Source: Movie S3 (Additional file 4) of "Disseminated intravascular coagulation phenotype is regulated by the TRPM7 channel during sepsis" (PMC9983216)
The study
The authors ask whether TRPM7, a calcium-permeable channel with a kinase domain, takes part in endothelial responses to endotoxin, using cultured cells, mice, zebrafish, rats and patient samples.

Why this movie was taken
It belongs to a time series of live imaging of the retina in anaesthetised female C57BL/6 mice by confocal scanning laser ophthalmoscopy. This mouse received LPS (3 mg/kg i.p.), then carvacrol (80 mg/kg i.p., used as a TRPM7 inhibitor, not fully specific) 1 h later; it was filmed 3 h after LPS. Grey is reflected 638 nm light, showing the optic nerve head and retinal vessels (arterioles and venules, not labelled here). Red is the anti-Ly6G-Alexa Fluor 647 channel, used to mark neutrophils. Single panel. Videos were captured at 30 frames per second for 30 s; playback timing of this file is not stated. Field of view 425 to 575 µm; no clock or scale bar.

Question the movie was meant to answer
How do neutrophils behave in the retinal vessels at this time point, and do any interact with the vessel wall for more than 1 s?

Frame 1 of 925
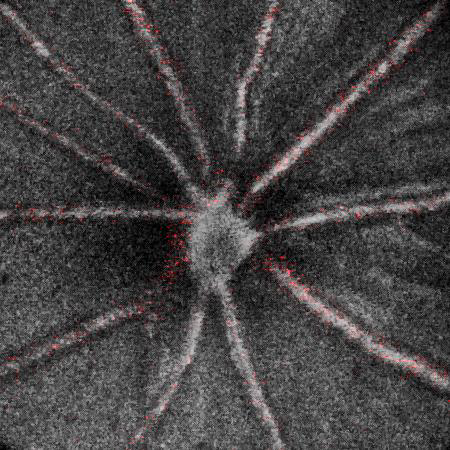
The retina's inner circulation fans out from the optic nerve head, where arterioles bring blood in and venules drain it. About ten of these vessels, bright in reflected light, run outward from the disc, and the frame alone does not separate the two types. Their endothelium normally stays non-adhesive, so neutrophils sweep past with the blood. In other vascular beds, endotoxin acting through TLR4 makes endothelial cells display selectins and then ICAM-1 and VCAM-1, which slow neutrophils into rolling and firm arrest, mostly in venules. This mouse is 3 h past LPS and 2 h past carvacrol, so the movie asks whether neutrophils still hold on to the wall when TRPM7 is probably inhibited; carvacrol has other targets.

At this instant, the large vessels remain traceable almost to the disc, with no obvious interruption. Ly6G signal is scattered as fine specks along most vessels and beside the disc, and I see no compact body of roughly neutrophil size (about 10 µm). The specks follow the blood columns, so they probably reflect antibody circulating in plasma plus detector noise, although dim or fast-moving cells could be hidden among them. One frame cannot show adhesion: a neutrophil must hold its place for more than 1 s to count as interacting.

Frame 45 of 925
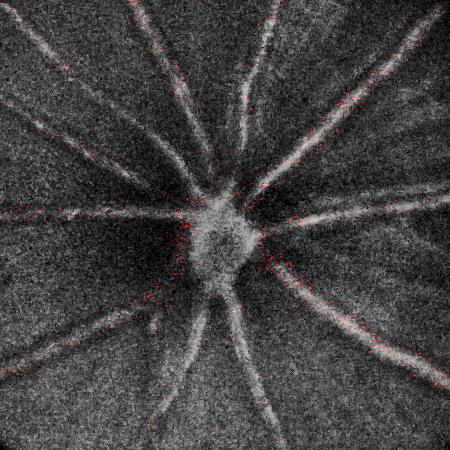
No neutrophil holds on to the vessel wall over this interval. If the 925 frames span roughly the 30 s recording, about 1.5 s has passed, just long enough to apply the 1 s criterion: an arrested cell would have stayed as a compact Ly6G body at one place on a vessel. Instead, the Ly6G specks along each vessel rearrange from moment to moment, which supports the earlier reading of plasma antibody plus detector noise. They also fall to about a third of their first-frame density within two frames, along all vessels at once; that is too fast and too general for cells leaving, so the first frame was probably rendered differently. The label beside the disc does persist, but as a diffuse band of changing specks, so it looks more like background or out-of-focus blood than an adherent cell.

Free-flowing neutrophils are not ruled out. Blood in large mouse retinal vessels moves at millimetres per second or faster, reaching about 100 mm/s at the centre of the largest ones (PMC6516827), so a cell could cross the field within a frame or two. The vessels keep their course and show no new interruption. The endothelium could be non-adhesive because carvacrol blunted its activation, but this movie alone cannot show that.

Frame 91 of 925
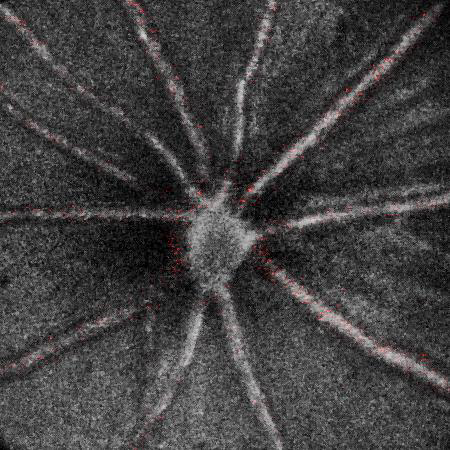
The endothelium still holds no neutrophil that I can identify. Over roughly another 1.5 s (about 3 s in total), no compact Ly6G body keeps its place on a vessel wall. A denser cluster of Ly6G signal appears briefly where one vessel meets the disc, then disperses within about a quarter of a second. It could be a neutrophil passing with the blood, but it is hardly larger than the usual flicker and too brief to count as an interaction.

The persistent label beside the disc curves toward the end of a neighbouring vessel, and similar specks bridge the gap between another vessel and the disc. This favours out-of-focus blood: these vessel roots probably bend out of the reflectance focus while antibody in their plasma still fluoresces. A brief dimming of several vessels comes with a shift of the whole retina and recovers, so it suggests eye or breathing motion rather than a loss of perfusion.

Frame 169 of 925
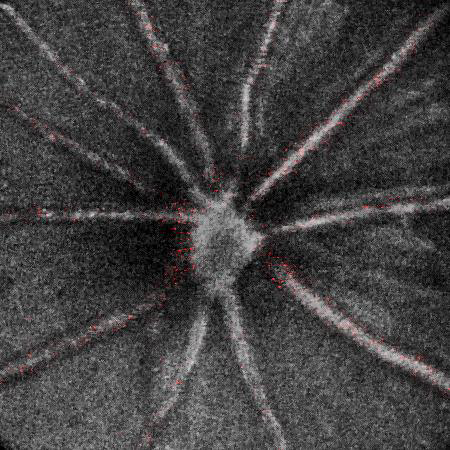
The retinal endothelium still shows no sustained hold on neutrophils after about 5.5 s in total. Over these roughly 2.5 s, no compact Ly6G body stays on one stretch of wall, although a cell arrested for more than 1 s should have remained visible. A small Ly6G cluster on one vessel now was absent about 0.4 s earlier and is no larger than the usual flicker, so I do not count it as a neutrophil.

The diffuse label beside the disc again bends toward the end of a neighbouring vessel, which fits blood in an out-of-focus vessel root. An adherent cell hidden in that blur cannot be excluded. The vessels remain continuous, with no sign of blockage.

Low adhesion is not the only explanation: in other endotoxin studies, many neutrophils become trapped in lung and liver microvessels, so few may be reaching the retina. Separating that from a carvacrol effect needs the LPS-only and untreated recordings.

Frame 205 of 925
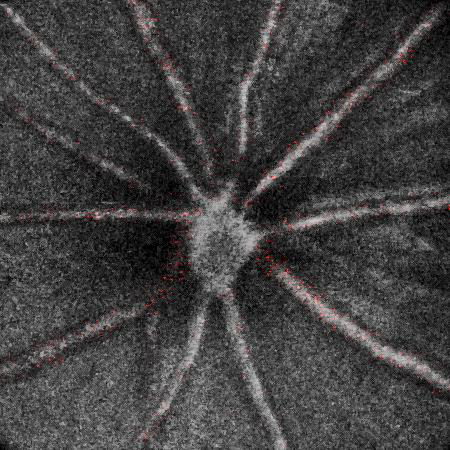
The retinal endothelium still neither arrests nor visibly slows a neutrophil over this further 1.2 s (about 6.6 s in total). Rolling can be tested as well as arrest: in other venules, selectin-bound neutrophils usually roll at tens of micrometres per second or less, so one here would have stayed in view, advancing stepwise along its vessel. Instead, small Ly6G clusters near the vessel roots appear and vanish within about 0.2 s, with no trackable path.

Some Ly6G specks lie along the edges of the bright vessel stripes, but that need not mean wall-bound cells. The stripe is probably a central reflection narrower than the blood column, so labelled plasma would extend beyond it. Beside the disc, the diffuse label now runs more clearly into the end of the neighbouring vessel, strengthening the reading of an out-of-focus vessel root. The major vessels remain continuous, with no sign of obstruction.

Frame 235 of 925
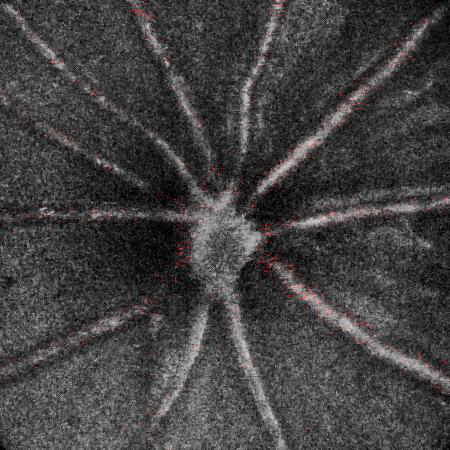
The retinal endothelium still shows no neutrophil arrest over roughly another second (about 7.6 s in total). This span only just meets the 1 s criterion, but no compact Ly6G body appears that could start an interaction. Ly6G signal briefly thickens at one vessel root, in the gap between disc and vessel, then disperses within a few tenths of a second. That is too short for adhesion and fits the flicker seen before.

Label is uneven between vessels: two neighbouring ones carry few specks in both frames, while several broader ones carry more. A larger column of labelled plasma could explain this, as could focus depth, so it does not by itself point to preferential neutrophil recruitment in venules.

The far end of one sparsely labelled vessel becomes harder to trace, with no Ly6G body lodged there. It has probably slipped out of focus, though reflectance alone cannot confirm its flow.

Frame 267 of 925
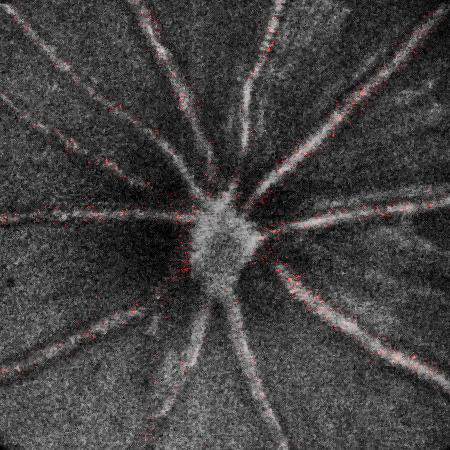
The retinal endothelium still captures no neutrophil that I can identify over this further second (about 8.7 s in total). Ly6G signal thickens briefly at the root of one broad vessel, but it has dispersed within about 0.2 s and does not reappear as a body rolling along the wall. A neutrophil carried past by the blood could do this, as could ordinary flicker; neither meets the 1 s criterion.

One narrow vessel fades in reflected light and then becomes traceable again within a few tenths of a second. Such rapid recovery fits changing focus or reflection better than a plug of cells forming and clearing. Another vessel's bright stripe now looks broken partway along, yet Ly6G specks persist around its faint outer end, so plasma probably still fills it. Filling alone does not prove flow, however. The curved label beside the disc persists, still without a distinct adherent cell.

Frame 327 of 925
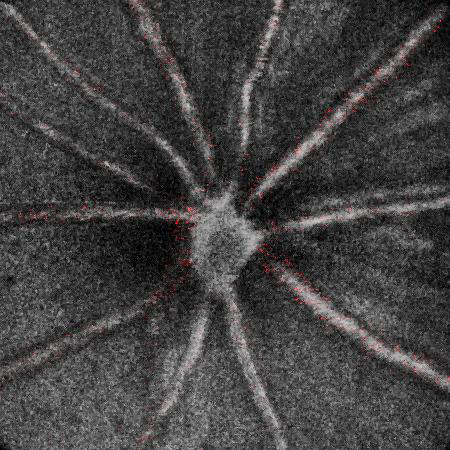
The retinal endothelium still holds no identifiable neutrophil over this longer stretch, nearly 2 s (about 10.6 s in total), which tests the 1 s criterion more firmly than the last two intervals. Ly6G signal gathers at the root of one broad vessel but thins again within a few tenths of a second. It never becomes a compact body that stays or rolls, so brief passage or flicker remains the better reading.

The vessel whose stripe looked broken is now continuous to its outer end, which favours a change in focus or reflection over a lodged plug of cells. Beside the disc, diffuse label again joins a neighbouring vessel's faint root, as expected for plasma in an out-of-focus segment.

One narrow vessel shows almost no specks at this instant, but this is flicker rather than a loss of label: averaged over each interval, it carries about as many as before. Broad vessels keep a far higher average, as a larger column of labelled plasma would. Single frames are therefore a poor guide to vessel type or neutrophil recruitment.

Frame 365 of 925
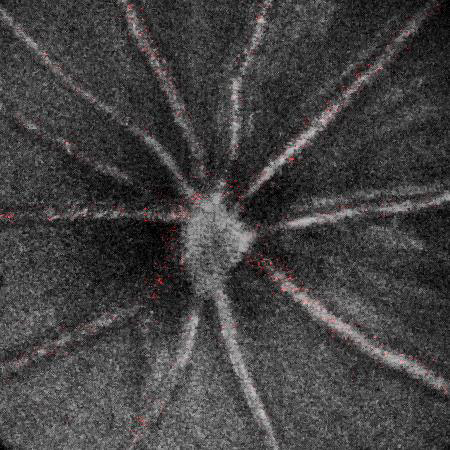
The retinal endothelium still shows no neutrophil arrest over this further 1.2 s (about 11.8 s in total), a span only just long enough for the criterion. Ly6G signal condenses at the root of one vessel near the end of the interval, but has thinned again about 0.2 s later, so any cell there was passing rather than held.

Two small Ly6G clusters are now present, one within the diffuse label beside the disc and one toward the outer end of a narrow vessel. The first approaches neutrophil size, but neither can be followed back as a compact body, so they are candidates to check for persistence, not adherent cells.

The label beside the disc still leads toward the neighbouring vessel's root, whose reflection now stops short of the disc. That again fits plasma in an out-of-focus segment. The whole retina has shifted, probably with eye or breathing motion, while the major vessels remain traceable.

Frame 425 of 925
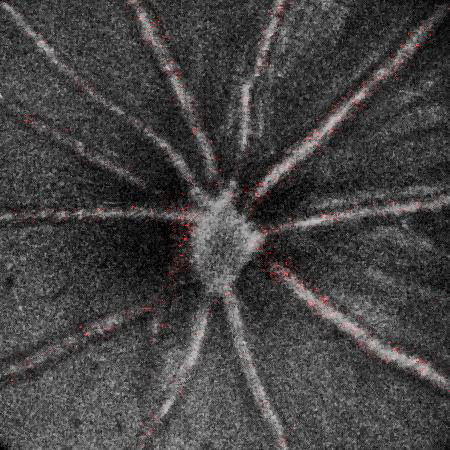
The retinal endothelium lets both candidates from the last note go, so neither was a held neutrophil. After allowing for the retina's shift, the cluster within the label beside the disc and the one toward the narrow vessel's outer end are both gone within about 0.07 s, far short of 1 s. The narrow vessel's reflected stripe is now continuous again, with no sign of a lodged cell.

Over the rest of these 2 s (about 13.8 s in total), small Ly6G clusters keep appearing at vessel roots, but each belongs to a moment and does not predict the next. The amount of label there, averaged over a second, hardly changes. Roots simply carry the most label, so chance groupings form there most often; one adherent cell would instead have kept its shape.

The label beside the disc leads into the neighbouring vessel's root, where a short, faint side segment also carries specks, probably a small branch. Free-flowing neutrophils remain unresolved.

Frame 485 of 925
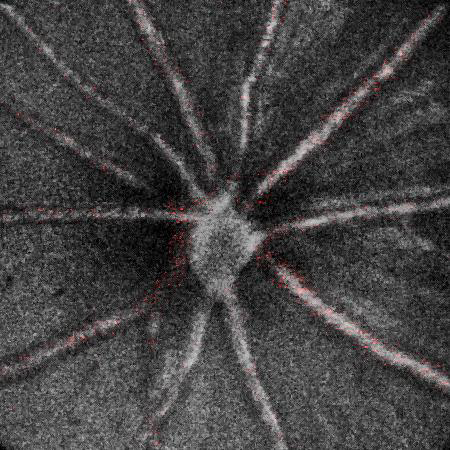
The retinal endothelium still arrests no identifiable neutrophil over this further 2 s (about 15.7 s in total, just past halfway). Ly6G signal tightens at the roots of two vessels on opposite sides of the disc, but each cluster loosens within about a third of a second. Neither leaves a body that stays or rolls, so passing cells or flicker remain the better readings.

The label beside the disc now traces a nearly continuous curve into the neighbouring vessel, the clearest sign so far that it is blood in an out-of-focus vessel root. Midway through, that label thins while several vessels dim and the retina shifts, then both recover within about a third of a second. Such joint recovery fits motion changing the focus rather than cells detaching or flow stopping.

The narrow vessel's specks again line much of its length, with no compact cell among them. Faster neutrophils remain unresolved.

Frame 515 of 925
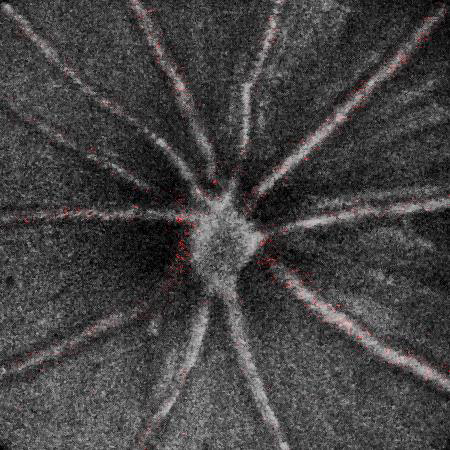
The retinal endothelium still shows no held neutrophil over this further second (about 16.7 s in total), a span that only just meets the 1 s criterion. A small Ly6G cluster appears at the root of one broad vessel about halfway through and has loosened within about 0.2 s. Another, at the root of a narrower vessel, is compact only at the end, so it is a candidate to check for persistence, not an adherent cell.

The label beside the disc keeps its place but not its internal pattern. It is now denser along the disc margin and fainter toward the neighbouring vessel, so the near-continuous curve of the last note has partly broken up. Because the label has thinned and refilled before, changing focus or noise explains this better than cells leaving. Plasma in an out-of-focus vessel root remains the likely source. The major vessels stay traceable, with no sign of obstruction.

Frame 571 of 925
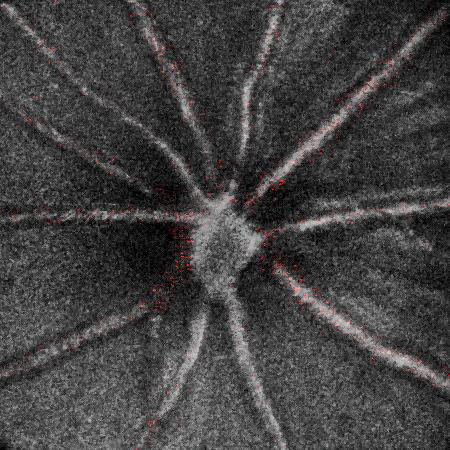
The retinal endothelium still arrests no identifiable neutrophil over this further 1.8 s (about 18.5 s in total), long enough to test the 1 s criterion. The candidate at the narrower vessel's root has gone within about 0.07 s, so it was a passing cell or flicker rather than a held neutrophil.

A small, elongated Ly6G cluster now lies along the edge of a broad vessel near its root, and another toward the outer end of a different vessel. Both were absent about 0.3 s earlier, so they remain candidates until they persist.

The label beside the disc again reaches the neighbouring vessel's end, so the gap in the last note was temporary, as expected for plasma in an out-of-focus root. At this instant the label breaks into comb-like streaks. The retina is almost still, so they are probably line-by-line detection noise, not separate cells or motion. A mid-interval shift and dimming recovers within about 0.3 s, leaving the major vessels traceable.

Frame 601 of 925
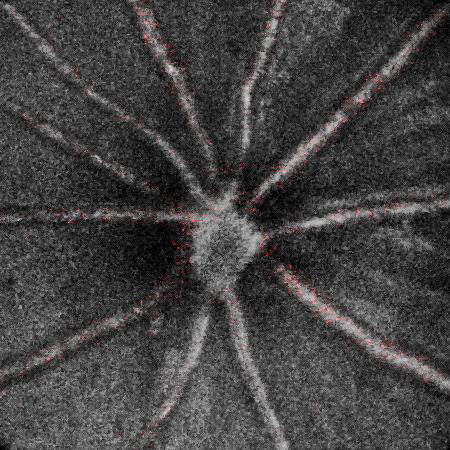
The retinal endothelium releases, or never held, both candidates from the last note. Over this further second (about 19.5 s in total), the elongated Ly6G cluster beside the broad vessel's root is gone within about 0.07 s. The cluster toward the outer end of the other vessel also loosens quickly into scattered specks. Neither leaves a body that rolls along the wall.

The same broad vessel carries another brief Ly6G cluster farther from the disc about two-thirds of the way through, but it too has dispersed within about 0.2 s. A neutrophil moving freely at 1 mm/s would advance some 30 µm per recorded frame, so isolated appearances without a track fit passing cells. They fit flicker equally well.

The label beside the disc is now sparser toward the neighbouring vessel. Its comb-like streaks were gone within about 0.07 s, too brief for a row of adherent cells. The major vessels remain traceable, with no sign of obstruction.

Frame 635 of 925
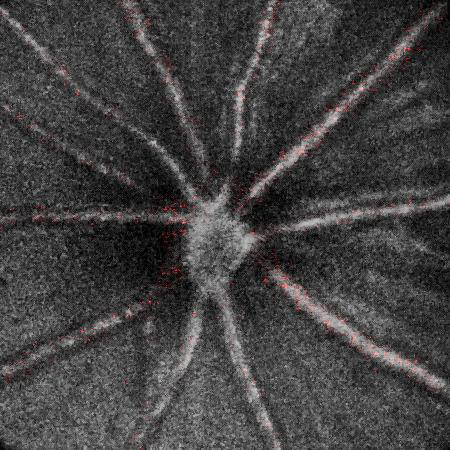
The retinal endothelium still arrests no identifiable neutrophil over this further 1.1 s (about 20.6 s in total), a span that only just meets the 1 s criterion. Ly6G signal briefly bridges the gap between the disc and one broad vessel about a third of the way through, then thins within about 0.2 s. Because it lines up with the vessel's course, it probably marks blood in a root below the reflectance focus, with or without a passing neutrophil. A small streak at another broad vessel's root is lost just as quickly, during a dimming and shift of the whole retina.

A single compact Ly6G spot then lights up in the label beside the disc, one frame before the end, and is absent in the next. A neutrophil swept through by the blood could do this, as could noise; a held cell could not. The rest of that label now falls into loose patches, which is its usual momentary pattern and no evidence of separate adherent cells. The major vessels remain traceable.

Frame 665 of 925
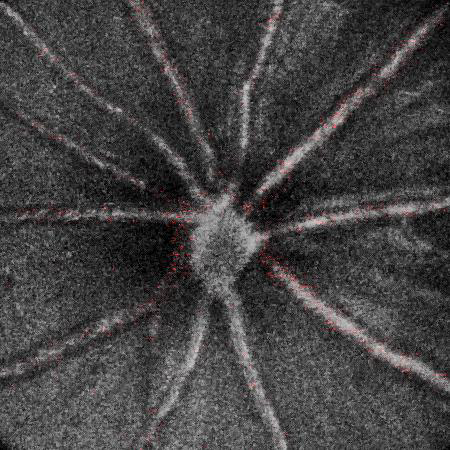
The retinal endothelium still arrests no identifiable neutrophil over this further second (about 21.6 s in total). In the gap between the disc and one broad vessel, Ly6G clusters appear early and again near the end, with sparser moments between. They are separate momentary groupings, each gone within about 0.1 s, and the label in the gap averages out to its usual level, so one cell detaching and returning is not needed. Plasma in a root bending out of focus is the likelier source, perhaps with fast passing cells. On the opposite side of the disc, a compact spot at another broad vessel's root is lost within about 0.2 s.

The loose patches beside the disc have rejoined into a curve leading to the neighbouring vessel, supporting a single out-of-focus blood column rather than separate adherent cells. The major vessels remain traceable, with no sign of obstruction.

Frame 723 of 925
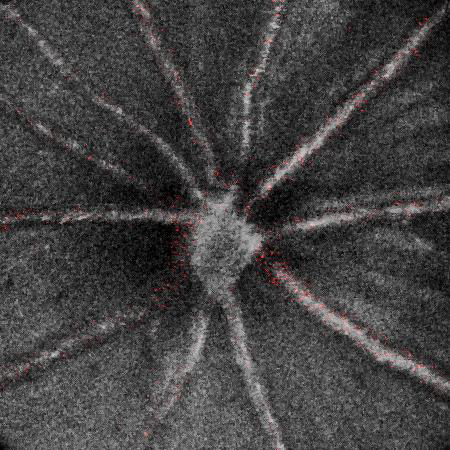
The retinal endothelium still arrests no identifiable neutrophil over this further 1.9 s (about 23.4 s in total), ample time to test the gap between disc and broad vessel. Ly6G clusters come and go there from one moment to the next, while the average amount of label stays level. That fits labelled plasma in an out-of-focus root; a held neutrophil would have given one steady body.

Midway through, small bright Ly6G spots lie along the same vessel farther out, but they are gone about 0.3 s later without a rolling track. About 0.5 s before the end, an unusually bright, elongated spot appears in the band beside the disc and has gone within about 0.07 s, so it is at most a passing cell. Two new candidates remain: a compact spot on another vessel and a looser thickening at a broad vessel's root across the disc, both new at this instant.

One narrow vessel's stripe breaks only at the end, with no Ly6G body at the gap, so changing focus or reflection is likelier than a neutrophil plug.

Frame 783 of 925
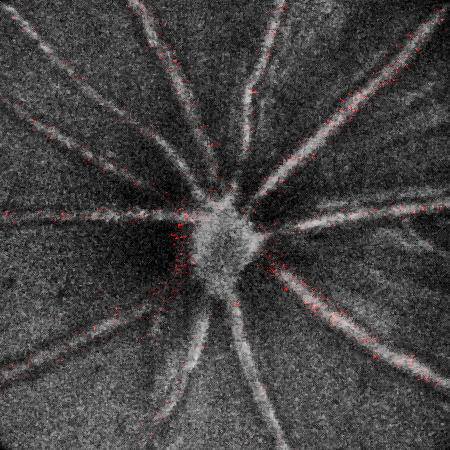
The retinal endothelium still arrests no identifiable neutrophil over this further 1.9 s (about 25.4 s in total), and neither candidate from the last note proves to be a held cell. Both fade within about 0.07 s as the retina jumps and dims. They do not return as bodies when it settles, and nothing rolls away from their places. At the broad vessel's root, ordinary plasma label comes back with focus and then stays level for the rest of the interval.

The narrow vessel's broken stripe is continuous again within about 0.3 s. Its break came just as the retina began to move, supporting a focus change over a plug. Ly6G label now condenses where the diffuse band beside the disc meets another vessel's root. It was absent there one sampled moment earlier, so this denser patch is only a candidate, as is a looser cluster farther out along a broad vessel.

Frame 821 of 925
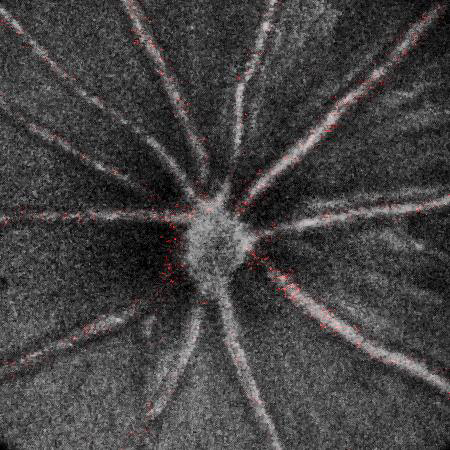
The retinal endothelium still arrests no identifiable neutrophil over this further 1.2 s (about 26.6 s in total), and both candidates from the last note fail the 1 s test. Each is gone within about 0.07 s. Where the band beside the disc meets the neighbouring vessel's root, new groupings form and vanish at scattered places, while the average label there stays constant. That is what plasma seen through detector noise should do; a slowing neutrophil would carry its label along as one body. The looser cluster farther out along the broad vessel leaves no trackable roll.

Late in the interval, the retina shifts and several vessels fade, then regain their reflection within about 0.2 s, again favouring motion and focus change over interrupted perfusion. A denser Ly6G cluster now lies on another broad vessel just beyond its root. It approaches neutrophil size but was only scattered specks 0.2 s earlier, so it remains a candidate until it persists.

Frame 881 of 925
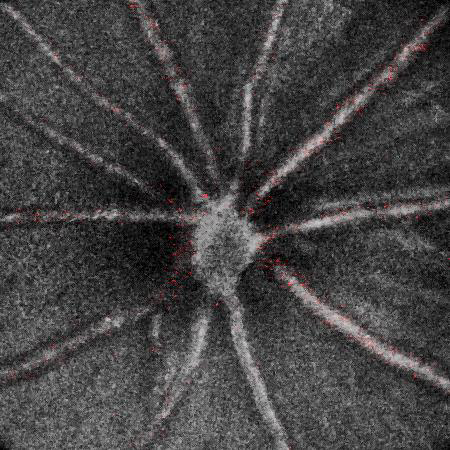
The retinal endothelium still arrests no identifiable neutrophil over this further 1.9 s (about 28.6 s in total), and the last candidate also fails the 1 s test. The Ly6G cluster on the broad vessel just beyond its root has already broken up within about 0.07 s. Denser moments recur there because this root carries much of the vessel's label, but the average stays level and no body moves along the wall. Labelled plasma in an out-of-focus root, perhaps with passing neutrophils, remains likelier than one slowing cell.

Two bright spots stand out later: one on a neighbouring vessel about two-thirds of the way through, gone within 0.3 s, and a compact one in the band beside the disc about 0.3 s before the end, gone within about 0.07 s. Either could be a neutrophil swept past. A small Ly6G spot where a narrow vessel meets the disc has appeared only at this instant. It is probably smaller than a neutrophil, so it stays a candidate for the remaining 1.4 s. The major vessels remain traceable.

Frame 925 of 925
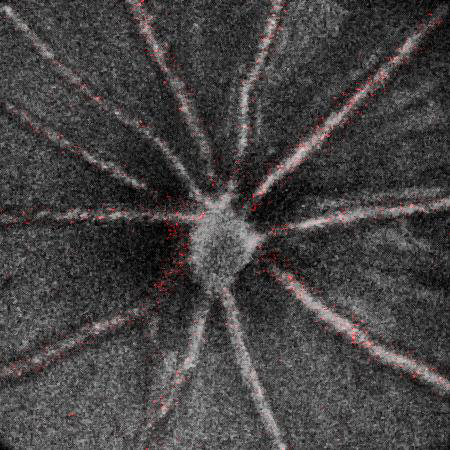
The retinal endothelium ends the recording without arresting an identifiable neutrophil. Over this last 1.4 s (about 30 s in total), the small Ly6G spot where the narrow vessel meets the disc is gone within about 0.07 s, so the last candidate also fails the 1 s test. About 0.5 s before the end, just after the retina jumps, a compact and unusually bright Ly6G body appears at the root of one broad vessel. It loosens toward the disc and is lost within about 0.2 s: possibly a passing neutrophil, not a held one. The major vessels stay traceable.

In the very last frame, bright specks double along most vessels at once, as dense as in the first frame. So sudden and general a rise cannot be neutrophils landing and probably reflects how the file's end frames were rendered. A cluster partway along one broad vessel appears only then and cannot be tested.

Across the movie, no candidate stays or rolls as one body for over 1 s. This does not show that carvacrol blunted endothelial activation: the LPS-only recording at 3 h likewise lacks held or rolling cells, so 3 h may simply be too early in these mice, or too few neutrophils may reach the retina. An untreated recording and more animals are needed.

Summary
Retinal endothelium decides whether passing neutrophils stay in the blood. In other vascular beds, endotoxin makes it display selectins, ICAM-1 and VCAM-1, which slow neutrophils into rolling and arrest. This mouse was filmed 3 h after LPS and 2 h after carvacrol.

If 925 frames span 30 s, no Ly6G body of neutrophil size held or rolled for more than 1 s. The speck pattern is essentially new every 0.07 s, even at the scale of a cell, so the clusters that kept appearing at vessel roots were momentary. The brightest, at about 23 s beside the disc and at about 29.5 s at a broad vessel's root, lasted no more than about 0.2 s and could be passing cells. Averaged over the movie, the label fills every major vessel as a smooth column, as expected for antibody in plasma. The band beside the disc is continuous with a neighbouring vessel that curves around the disc margin; the 12 h recording of what looks like the same eye shows this vessel in reflected light.

The retina jumps ten times, about 3 s apart. Between jumps the major vessels stayed traceable, with no sign of lasting obstruction, although flow itself was not measured.

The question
No neutrophil interacted with the vessel wall for more than 1 s here, within the limits of detection. The same tests readily find rolling cells in both 12 h recordings. With LPS and carvacrol at 12 h, two compact cells creep toward the disc along one broad vessel at about 3 to 5 µm/s, as expected in a venule. The corresponding vessel, seen 3 h after LPS in this movie, carries none.

The LPS-only recording at 3 h also shows no held or rolling cell, although its caption says it shows interaction. These two movies therefore give no visible carvacrol effect at 3 h; both are compatible with a response that has not yet developed. In another mouse model, several leukocytes rolled along retinal veins 4 h after footpad LPS, and rolling peaked at 48 h (PMC2569143). One recording per condition cannot exclude rare interactions or a drug effect, and a TRPM7 role would need a more specific inhibitor or knockout.

How free neutrophils behave remains unresolved. No consistent movement along the vessels emerged, and large-vessel blood can carry a cell across the field within a frame. Dim or out-of-focus adherent cells could also be missed.

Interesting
1. The retina jumps every 2.7 to 3.2 s, by about 21 to 34 µm, probably with breathing or gasping at about 20 per minute. The jumps come about every 2.4 s with LPS alone at 3 h, but every 4 to 6.5 s in the two 12 h recordings. Slower breathing could reflect illness or deeper anaesthesia. The timing is clear if each file spans 30 s; the cause is a guess. Test: record respiration and ECG alongside, across times and treatments.

2. After each jump, the retina returns in two phases: about 70% within 0.13 s, then the remaining several micrometres with a half-time near 0.4 to 0.5 s, over about 2 s. The fast part may be the breath ending and the slow part the eye or head relaxing, or venous pressure falling. The two phases are clear, their cause is not. Test: compare retinal position, vessel width and airway pressure during controlled ventilation.

3. Ly6G label spans about 20 µm across the broad vessels, roughly twice the width of the reflected stripe, and fills the middle almost as strongly as the sides. Specks flanking the stripe therefore mostly show the full blood column, not antibody lining the wall. The haze is much weaker in the carvacrol recording at 12 h, perhaps because less antibody was free in plasma; injection timing or gain could also explain it. Test: isotype-matched fluorescent antibody and a plasma dextran at fixed settings.

